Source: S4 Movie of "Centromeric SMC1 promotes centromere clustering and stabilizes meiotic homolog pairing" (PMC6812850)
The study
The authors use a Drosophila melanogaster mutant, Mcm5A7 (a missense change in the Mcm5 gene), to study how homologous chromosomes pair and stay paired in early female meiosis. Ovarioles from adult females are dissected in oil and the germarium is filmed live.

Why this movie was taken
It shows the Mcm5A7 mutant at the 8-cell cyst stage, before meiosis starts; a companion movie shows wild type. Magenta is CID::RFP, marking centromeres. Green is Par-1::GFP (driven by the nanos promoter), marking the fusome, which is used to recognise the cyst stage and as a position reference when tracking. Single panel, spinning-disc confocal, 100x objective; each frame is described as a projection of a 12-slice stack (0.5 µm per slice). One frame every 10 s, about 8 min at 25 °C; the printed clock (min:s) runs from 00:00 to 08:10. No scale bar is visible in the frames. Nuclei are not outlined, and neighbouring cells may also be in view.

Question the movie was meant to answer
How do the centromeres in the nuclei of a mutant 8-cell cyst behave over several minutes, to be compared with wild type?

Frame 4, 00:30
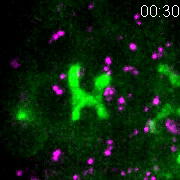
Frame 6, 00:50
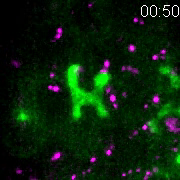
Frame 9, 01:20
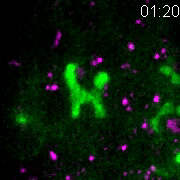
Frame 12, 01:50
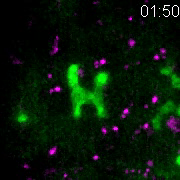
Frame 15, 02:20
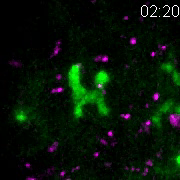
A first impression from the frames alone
This nucleus seems to change rotation axis or sense before its long circuits begin. Seen: from about 00:30 to 02:30 the elongated CID group creeps down the side nearer the fusome. From 02:40 to 03:30 it cuts through the middle of the area it later circles, to the outer side. From 04:40 it goes round the rim and moves up that same fusome-facing side, opposite to its early travel there. The notes describe only the later sense. Inference: a crossing through the projected middle suggests an axis lying closer to the image plane, and later rim travel suggests an axis nearer the viewing direction. The group is dimmer during the crossing, consistent with a depth change. Axis switching would sweep chromosomes through more of the nuclear volume than one fixed axis.

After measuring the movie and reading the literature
Nucleus changes path and apparent sense of spin
In one mutant fly egg-precursor nucleus, a centromere group first moves clockwise, then cuts across the middle and circles anticlockwise almost twice, a projected path that no single fixed spin axis fits; whether the nucleus really changed axis is untested.

In 8-cell germline cysts, nuclei rotate in a dynein-dependent way, and centromeres are tied to the envelope (reviews). The question is whether this one nucleus kept a single spin axis.

What a firm answer needs is missing: 3D tracks, or several foci in this nucleus moving as one body. Only projections and one group are available. The published 3D volume, the nearest substitute, speaks against part of the first reader's inference.

What is seen: the elongated centromere group can be followed through all 50 frames. S6 Movie is the same nucleus, starting at frame 16 here, and supplies the authors' outline. The group goes clockwise along the top, slides down inside the fusome-facing side, climbs back and crosses at 0.2-0.4 of the radius. It rests at the outer rim, then runs anticlockwise for more than a full turn. Fusome drift does not explain it. The dimming is not specific to the crossing; the group is dimmest at the outer rim, on both visits.

A single fixed axis misses the whole projected track by 3.4 px, against 1.2 and 1.4 px for its early and late parts. None of 36 simulated fixed-axis tracks exceeded 2.6 px. The apparent sense also reverses. That is 1 of 1 mutant nucleus.

The repeat is weaker than it looks. The wild-type nucleus of S5 circles the rim and then cuts across, so a crossing is not peculiar to the mutant. But its fixed-axis misfit, about 2.7 px, falls inside simulations with 2.5-3 px noise. Eight other groups gave no usable test.

What kind of motion this is remains open. The paper's ellipsoid for the arrowed nucleus is 15.7 um3 and nearly flat. A path on the nuclear surface would need about 58-75 um3, so the group may have taken a chord, or the nucleus shifted. Yet even a flat path with 0.2 um depth noise would exceed the published figure, so the two tracks may not be comparable.

The paper plots the crossing (Fig 3b, 3c) and finds equal covered volumes, but passages read do not discuss axis or sense. The primary 2015 paper was not available to me.

Verdict: observation confirmed with small corrections; interpretation partly supported. A change of axis or sense is the best reading at about 45%, a chord-like shift about 35%. The suggested gain in chromosome mixing is untested. This is a modest, unremarked detail of a known movement.

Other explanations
(1) Chord-like path: the group slides or the nucleus shifts sideways within about one plane, with no new axis; about 35%. For: Fig 3d draws a flat, nearly horizontal ellipsoid of 15.7 um3 for 48 points; with my x-y extent (3.06 x 2.45 um) that leaves about 0.5 um half-thickness. A path held on a 2.4-3.0 um shell needs about 58-75 um3, with front/back choices searched. Against: centromeres are tethered to the envelope (review). The volume is itself a shaky test: even a perfectly flat path with 0.2 um z noise, under half a 0.5 um slice, gives about 22 um3, so the plotted track may not be comparable with mine.
(2) Same axis, reversed sense only; about 10%. For: frames 8-15 and 16-20 roughly retrace. Against: frames 10-21 lie up to 9.7 px off the late ellipse.
(3) Identity swap; about 5%. Against: one continuous elongated object; for frames 16-36 the authors' S6 and Fig 3c link it the same way.
(4) Drift, bleaching or refocusing; about 5%. Fusome subtraction does not remove the effect; refocusing is not testable in projections.

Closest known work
Nearest: PMC6812850 (opened), same nucleus, plots the crossing without comment. What is left as new: the opposite early travel in frames 1-15 and the fixed-axis misfit. PMC7140621 (opened): review of Christophorou 2015; 8-cell nuclei undergo 'cycles of rotations' requiring dynein, with microtubules from fusome, nuclear envelope and centrosomes, centromeres about 300 nm/s; passages read say nothing on axis persistence. PMC9140367 (opened): review; Klaroid/Klarsicht tether centromeres and induce rotation. PMC4263375 (opened): mouse spermatocytes, unidirectional rotation plus random telomere movement; differs in constancy of sense. The primary Christophorou 2015 paper was not found in searches and not read, and may describe this.

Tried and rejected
Image registration of S6 to S4 failed (NaN); replaced by track matching. Fusome subtraction did not rescue a fixed axis. The first bleaching reference was unreliable; replaced by local foci. Dimming as a depth marker of the crossing was rejected. A matched 21-point null was run for WT S5 and weakened it as a repeat. Eight other groups (4 in S4, 4 in S3) were tracked automatically: two S4 tracks merged onto one object, two S3 tracks were lost, two (one S4, one S3) stayed confined to about 9-11 x 15-21 px, and two moved more widely but have no outline and unchecked linking; none counts for or against. A path on the envelope does not fit the published ellipsoid, but that test is itself doubtful.

